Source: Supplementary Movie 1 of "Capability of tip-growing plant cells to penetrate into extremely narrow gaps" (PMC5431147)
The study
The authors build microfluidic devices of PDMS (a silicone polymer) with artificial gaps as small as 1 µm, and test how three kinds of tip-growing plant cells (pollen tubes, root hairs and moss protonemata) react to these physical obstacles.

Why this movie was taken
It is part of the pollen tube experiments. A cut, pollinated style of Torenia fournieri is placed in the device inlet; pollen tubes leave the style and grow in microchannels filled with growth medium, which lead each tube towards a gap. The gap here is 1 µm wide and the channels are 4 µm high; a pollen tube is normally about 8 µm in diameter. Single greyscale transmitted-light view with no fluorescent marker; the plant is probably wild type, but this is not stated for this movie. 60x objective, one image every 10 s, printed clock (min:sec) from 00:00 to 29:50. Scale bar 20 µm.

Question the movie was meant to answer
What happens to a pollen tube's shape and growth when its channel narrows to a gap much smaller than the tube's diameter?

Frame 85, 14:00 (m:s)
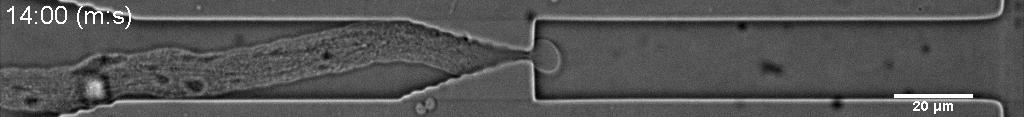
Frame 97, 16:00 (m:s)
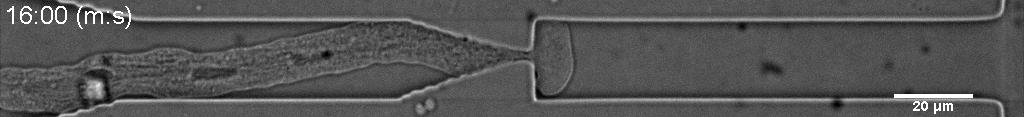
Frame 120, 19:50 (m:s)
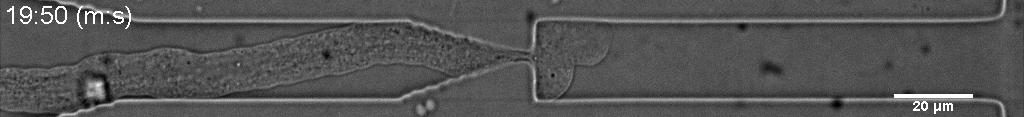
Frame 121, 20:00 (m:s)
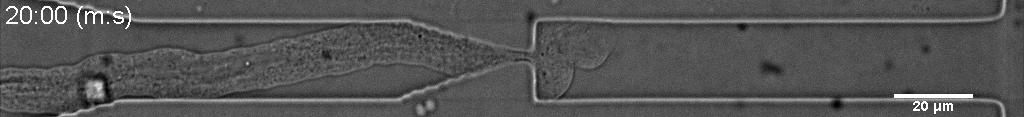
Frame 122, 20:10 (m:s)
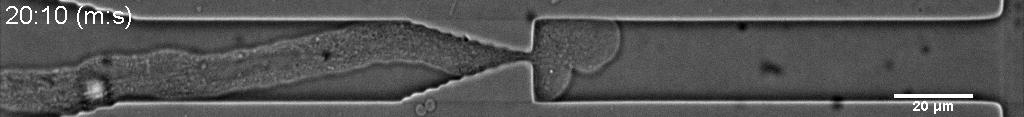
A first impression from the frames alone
New growth tip arises at the flank touching a sidewall, not at the dome centre opposite the slit. Frames: one flank meets its sidewall at about 15:30, and the new lobe emerges at that same corner from about 17:20 and then follows the wall. The dome centre, nearest the line through the slit, stays almost still. Inference: wall contact may locally bias polarity or wall mechanics, or the already off-centre dome may have had a hidden polarity that produced both the earlier contact and the new tip. Chance is possible with one tube.

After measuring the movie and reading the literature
Pollen tube restarts from the wall-touching flank
After squeezing through a 1 µm slit and ballooning, this one pollen tube nearly stalls and then grows on from the side touching the channel wall, but that side was already the faster-moving one just before it touched, so whether the wall chooses the new growth site is untested.

What causes the restart site cannot be tested here: there is one tube, no polarity marker, and the paper's other movie shows only nuclei. What follows is what was seen.

A Torenia pollen tube leaves a 1 µm slit, swells to almost the full width of the exit channel, stalls, and resumes growth from one corner. The first reader's description holds. The upper flank meets its sidewall at frames 93-94, and a lobe is visible there from frames 105-106 and follows the wall. The front on the slit axis stays at x = 577-578 px for over three minutes, having moved at about 1.5-1.9 µm/min before. The device is stable there, and the one optical jump comes later.

Two measurements change the reading. First, the wall-side front never fully stops: it creeps at about 1.1 µm/min, then speeds up to about 3.5 and later about 6 µm/min. Second, that side was already moving faster before it touched. The fastest sector lay at lower right in frames 82-86, but in frames 90-93 the upper rim advanced about 7 µm/min and the lower about 2.5 µm/min. So contact may partly result from where growth had shifted.

Some measurements go the other way. At the angle where the lobe later formed there was no clear lead before contact (2.8 against 1.8-2.7 µm/min), and a lower row advanced as fast as an upper one. The early lead pointed at the wall, so the wall may have turned it. Nearly the whole free front stops within about 30 s of contact.

Fig. S2 gives stills of 12 tubes, this one being #2. Of the other 11, 6 are off-axis in the last still and 4 of these show medium between tube and wall; only #8 shows a clear restart from a shoulder. Stills cannot exclude earlier contact. The wall-hugging form is 1 of 12.

The nearest opened paper describes Neurospora swelling after a 1 µm channel and regrowing at several sites; another shows hyphae holding their vesicle centre against walls. The source paper pictures this tube's two-lobed shape (Fig. S2) and plots its delay (Fig. S4) but does not discuss the restart site.

My judgement: wandering growth focus 55%, contact-biased site 27%, chance or thin wall 13%, optical 5%. A real, modest observation. The deciding test is a polarity or calcium reporter in many tubes leaving slits into wide and narrow chambers.

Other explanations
(1) Wall contact pins or biases the growth site (about 27%). FOR: the free front stops within about 20-30 s of contact (frames 93-95); the lobe stays on the wall; the pre-contact lead pointed at the wall, so contact could have turned it along the wall; Neurospora shifts its vesicle centre towards walls met at an acute angle. AGAINST: upper flank faster before contact; off-axis growth without visible contact in 4 of 11 sisters; the lower flank also came within about 1-2 µm of its wall and made no lobe, although it touched only later, so this is weak.
(2) Chance or a locally thin or young wall (about 13%). FOR: the upper sector expanded last; one event. AGAINST: nothing direct. Upper rim contrast is lower (23-30 against 40-53 grey levels), but shading and focus confound it.
(3) Optical or device effect (about 5%). AGAINST: registration within about 0.15 px, and the lobe becomes the new tube (frames 120-180).

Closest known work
Nearest: PMC8092280 (opened), fungal hyphae in 1 µm channels. Fast-growing Neurospora often loses polarity and swells on leaving; the vesicle centre reappears at multiple branches when polarised growth resumes. Same: swelling after a 1 µm constriction, then regrowth at new sites. Differs: fungus, 50-100 µm long channels, hours, no link to sidewall contact in the passages read.
PMC6613077 (opened), Neurospora in PDMS: 'nestling' along walls with the vesicle centre displaced towards the wall; bulging and splitting after frontal hits. Same: growth held along a wall. Differs: no prior slit.
PMC6404937 (opened), same group, Torenia microslits: no restart site in the passages read.
PMC5158026 (opened), pollen lab-on-chip: none in the passages read.
PMC12148235 (abstract only): mechanics can steer pollen tubes.
Left as new: a plant example in one tube, with the timing of front arrest against wall contact.

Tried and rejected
Drift or a cut in the movie: rejected for frames 94-120. Full stop followed by a fresh tip: rejected, the wall-side front creeps throughout. Repeat in Supplementary Movie 2: not testable. Rim contrast as wall thickness: not usable. Pre-contact lead at the lobe's exact angle: looked for, not found. Radial, halo and rim trackers near walls: unreliable where stated; rows and kymographs used instead.

